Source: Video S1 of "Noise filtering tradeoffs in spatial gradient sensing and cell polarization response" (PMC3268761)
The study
The authors combine mathematical models with experiments on budding yeast (Saccharomyces cerevisiae) to ask how cells polarize in response to mating pheromone (α-factor) when the external signal is noisy. Yeast cells do not move; they respond to pheromone by growing a mating projection.

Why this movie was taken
It shows live bni1Δ mutant cells. Bni1 is a formin that makes the actin cables used to transport newly made proteins, such as the pheromone receptor, to the mating projection. The cells carry Ste20-GFP, used as a reporter of active Cdc42, a small G-protein of the polarity machinery. Single grey-scale fluorescence view, brighter where there is more Ste20-GFP; no printed labels, clock or scale bar. By the paper's methods, cells were in uniform α-factor for 1 hour before imaging (20 nM in the text; the movie caption says 20 μM). Imaged for 10 min at 1 min intervals (11 frames). Scale not stated.

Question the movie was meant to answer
Without Bni1, where is Ste20-GFP in pheromone-treated cells, and how does its distribution behave over 10 minutes?

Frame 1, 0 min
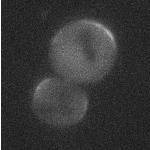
These two touching yeast cells, possibly a mother and daughter that have not separated, have had an hour of uniform α-factor and have broken symmetry without growing a visible projection. Normally, pheromone binds the receptor Ste2 and frees Gβγ, which recruits Far1 and the exchange factor Cdc24 and so activates Cdc42 at the membrane. Positive feedback through Bem1 gathers active Cdc42 into one cap. Ste20, a kinase that binds Cdc42-GTP, marks that cap, while Bni1 nucleates actin cables that carry secretory vesicles there and help keep it narrow. With α-factor uniform, no external gradient tells the cell where to polarize; with Bni1 gone, the movie tests whether the cap still forms, stays tight and holds its place.

The larger cell has a single Ste20-GFP crescent, broad and uneven, along the cortex facing away from its neighbour, so local Cdc42 activation evidently does not require Bni1. Much Ste20 remains in the cytoplasm, around a darker area that is probably vacuole. The smaller cell is less decided: it has a weak patch on one shoulder and a fainter stretch on the opposite flank, perhaps two competing sites. Both cells are still round, as expected if growth is poorly focused, but one frame cannot show whether these crescents are stable.

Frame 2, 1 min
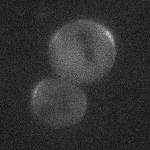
Within a minute, both cells redistribute Ste20 along their cortex, so the polarity sites are dynamic rather than fixed. In the larger cell, the broad crescent becomes more uneven: Ste20 concentrates at the end lying farther down the flank, while the stretch nearer the top of the cap fades. A faint rim also appears on the opposite shoulder, too weak to call a second site yet. In the smaller cell, the shoulder patch shifts slightly along the cortex, away from the neighbour, by losing its nearer end, and the stretch on the other flank weakens. The shoulder patch does not brighten as the flank fades, so there is no sign yet of one site gaining what the other loses.

Cdc42 and its partners are known to exchange between membrane and cytoplasm within seconds to tens of seconds, so a cap probably shifts by recruiting at one edge and losing from the other, without needing Bni1 cables. A small focus change, suggested by the altered vacuole outline, could contribute. Neither cell has started a projection.

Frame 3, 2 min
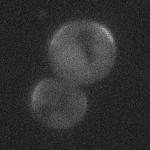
The larger cell keeps its dominant polarity site, but the site wanders. Ste20-GFP is now spread more evenly along the crescent, and its bright part reaches back toward the top of the cap, partly undoing the previous minute's shift down the flank. That back-and-forth suggests fluctuating Cdc42 activation within one broad zone rather than steady travel. The rim on the opposite shoulder has persisted and lengthened, so it is now better read as a weak second site, still far dimmer than the main crescent. Probably the main site has not fully outcompeted it for shared polarity proteins.

In the smaller cell, the patch becomes more diffuse and extends along the flank away from the neighbour, while the opposite flank still holds a faint rim, so the weaker stretch has not been eliminated. Loss of Bni1-directed delivery could leave both sites poorly focused, though without a wild-type cell here that remains an inference; uniform pheromone, which gives the cell no preferred direction, could do the same. Both cells stay round.

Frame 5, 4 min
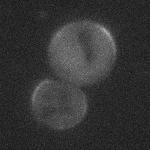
Between these two images, both cells keep their polarity sites, and Ste20-GFP spreads along more of the cortex instead of focusing. In the larger cell, the main crescent stays centred on the same shoulder with much the same peak, and a fainter tail reaches farther down the flank. The weak second site on the opposite shoulder is still there, about as bright as before; it stands out less because the cytoplasm looks brighter, so it has neither been eliminated nor clearly weakened. Two unequal sites therefore coexist.

The smaller cell's shoulder arc now extends back toward its neighbour, reversing its earlier drift, while the rim on its other flank has become clearer and longer. The shoulder remains the stronger of the two. Its outline is sharper overall, so a focus change may explain part of the rim's gain.

The larger cell thus holds a rough axis without Bni1, presumably through Cdc42 feedback, but the cap's edges are loosely set, perhaps because cable-directed delivery is poorly focused. The image stored for 3 min repeats the one at 2 min, so the pace of these shifts is uncertain. There is still no projection.

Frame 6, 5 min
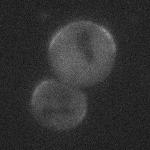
The larger cell now runs two polarity sites at once: the weak second site on the opposite shoulder has sharpened into a distinct Ste20-GFP arc nearly as bright as the original crescent, mainly because the original has shortened and lost about a fifth of its peak. Loss on one side with a smaller gain on the other suggests that active Cdc42 is being redistributed between sites drawing on a shared pool, though a slight focus change could exaggerate the new arc's sharpness. In budding yeast, PAK kinases such as Cla4, a relative of Ste20, phosphorylate Cdc24, which is reported to lower its activity (PMC5386590); such negative feedback could weaken an established cluster and let a rival grow. Uniform pheromone offers another explanation: in simulations, receptors active all around the cell recruit Far1-Cdc24 and keep seeding rival clusters, so none wins (PMC10569529).

In the smaller cell, the shoulder arc is slightly dimmer and more diffuse, while the opposite rim persists, strongest a little farther from the neighbour. The shoulder still leads, but the rim has not been lost. Without Bni1, both cells can polarize, the larger one has not settled on one site, and neither has a projection.

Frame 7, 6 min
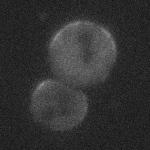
The larger cell's two polarity sites draw level, with the newer one now slightly ahead. The newer Ste20-GFP arc brightens a little, loses its end nearest the small cell and reaches up toward the distal pole, where a separate weak patch appears, almost as bright as the original site. The original crescent continues to fade at its peak but keeps a soft tail along its shoulder. Active Cdc42 is therefore spread in uneven patches around much of the cortex facing away from the neighbour, with dim gaps between them. The distal patch could be a third cluster or the start of a bridge between the two sites; one frame cannot tell.

The smaller cell does the reverse: its diffuse shoulder arc gathers into a brighter, shorter patch nearer its neighbour, while the opposite rim stays faint. Positive feedback can thus still concentrate Ste20 within about a minute without Bni1. Whether missing cables let these sites shift so easily, or uniform pheromone does, cannot be separated here. Neither cell has a projection.

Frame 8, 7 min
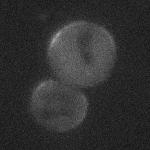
The larger cell has completed a change of dominant polarity site. The newer Ste20-GFP arc, on the shoulder on the small cell's side, has gathered into a short, bright patch, while the original crescent has faded to a faint rim close to cytoplasmic level and the weak patch at the distal pole has blurred. The final step is quick, but it ends a handover that has been building since the sites came near parity at 5 min, and each site stays on its own shoulder. Competition explains this well, with positive feedback at one site probably drawing Cdc42, Bem1 and Cdc24 from the other. Bleaching or uniform defocus would not brighten one side while dimming the other, and tilt is unlikely to be the main cause because the smaller cell's rim on the fading side does not dim.

The smaller cell's shoulder patch loses about a fifth of its peak, yet it remains that cell's brightest site; the opposite rim is long and weak. Without Bni1, these cells can still focus active Cdc42, but the leading site can change. A growth site that moves, or secretion impaired by the mutation itself, could each help explain why neither cell has a projection.

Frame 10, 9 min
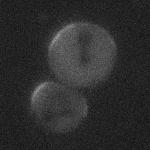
The smaller cell strengthens the site it already had and now has its clearest polarity site so far. Ste20-GFP has built up by about a third into a bright, continuous crescent on the same shoulder, while the opposite rim has shrunk to a faint, broken stretch. Gain at one site with loss at the other again fits competition for shared Cdc42, Bem1 and Cdc24. The shoulder has been this cell's leading region in every image, which suggests a lasting bias there, perhaps from self-reinforcing active Cdc42 or a cortical landmark, even though the patch drifts and changes width.

The larger cell has kept its newer site, but that site has loosened: the short patch is now a longer, softer arc reaching toward the distal pole, and the original crescent remains a faint rim. Both dominant arcs lie on the same side of the pair, so a slight tilt might exaggerate them. The image stored for 8 min repeats the one at 7 min, so how fast the crescent grew is uncertain. Neither cell has a projection.

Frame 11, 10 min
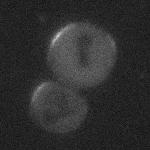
The larger cell tightens the polarity site it switched to. The loose Ste20-GFP arc of a minute ago has gathered into a sharp, bright band on the same shoulder, with a peak near its middle about a third higher, while the original crescent is down to a faint trace. Positive feedback can therefore still concentrate active Cdc42 without Bni1, and this site has held its region since 5 min. The smaller cell keeps its crescent, slightly dimmer and peaking nearer its neighbour, and its opposite rim has nearly gone. Because one cell's arc brightens while the other's dims, the tilt I raised at 9 min is a less likely cause.

Over ten minutes, Ste20 stays cortical and polarized. The larger cell hands its dominant site from one shoulder to the other, while the smaller cell keeps one shoulder and varies its width and strength. Bni1 is thus dispensable for having and focusing a cap. Its cables might help hold the cap in place, but mating yeast that have Bni1 also pass through a phase in which clusters appear, vanish and relocate, and uniform pheromone destabilizes polarity in simulations (PMC10569529), so this needs a wild-type comparison. Both cells end without a projection.

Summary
Pheromone signalling normally activates Cdc42 at the yeast cortex, positive feedback gathers it into one cap, and Bni1-nucleated cables deliver material there for projection growth. These bni1Δ cells had an hour of uniform α-factor, so no external gradient was supplied, and they still concentrated Ste20-GFP, the reporter of active Cdc42, in cortical crescents.

The larger cell began with one broad crescent on one shoulder. A weak second site appeared on the opposite shoulder at 1–2 min and persisted. The original faded as the second grew: they were nearly equal at 5–6 min, the second was clearly dominant at 7 min, and by 10 min it was a sharp band while the original was only a trace. The smaller cell led with the same shoulder throughout. Its patch drifted and spread, gathered at 6 min, dimmed somewhat at 7 min, and strengthened into a bright crescent at 9–10 min as a weak opposite rim faded.

The larger cell's reciprocal changes fit competition for shared polarity proteins, though the movie does not show those proteins. Neither cell grew a visible projection.

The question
Without Bni1, Ste20-GFP is partly cytoplasmic and partly in cortical crescents, usually with one dominant and sometimes with two sites per cell. Over 10 min the crescents spread and refocus. The larger cell's dominant site moves to the opposite shoulder through a gradual handover (0, 5, 7 and 10 min), while the smaller cell's stays on one shoulder and changes position, width and strength (2, 6, 7 and 9 min).

The movie answers clearly that polarization occurs and that its distribution is dynamic. It answers only partly how typical this is: one of two cells switches sites, in one focal plane where focus or tilt could alter brightness. The images stored for 3 and 8 min repeat those before them, leaving nine distinct images and some uncertainty in the pace. The movie cannot show that losing Bni1 causes the instability, because there is no wild-type comparison. Polarity clusters also relocate early in mating between yeast that have Bni1, and uniform pheromone alone destabilizes polarity in simulations (PMC10569529). A second yeast formin, Bnr1 (PMC7900418), also remains, so loss of Bni1 need not mean loss of all cables.

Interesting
The larger cell's polarity relocates by a rival site growing while the first fades, each staying on its own shoulder about a third of the circumference apart. Apart from a brief patch near the distal pole at 6 min, little signal passes between them. This suggests competition more than sliding. I am moderately confident; faster three-dimensional imaging of Ste20 with Bem1 or Cdc24 would separate the two.

The smaller cell keeps returning its peak to one shoulder, and the larger cell's rival grows where a faint rim had been since 1 min. The cortex may carry a lasting bias, such as a bud-site landmark or self-reinforcing active Cdc42. Confidence is low to moderate; mapping bud scars and deleting RSR1 would test the landmark idea.

Neither cell builds a clear crescent at the contact between them. If they are mother and daughter, Cdc42 inhibition at the old division site, known to involve Rga1 in budding (PMC3577668), could exclude polarity there. Confidence is low, since two cells could avoid it by chance; many pairs, with septin markers and rga1Δ, would tell.

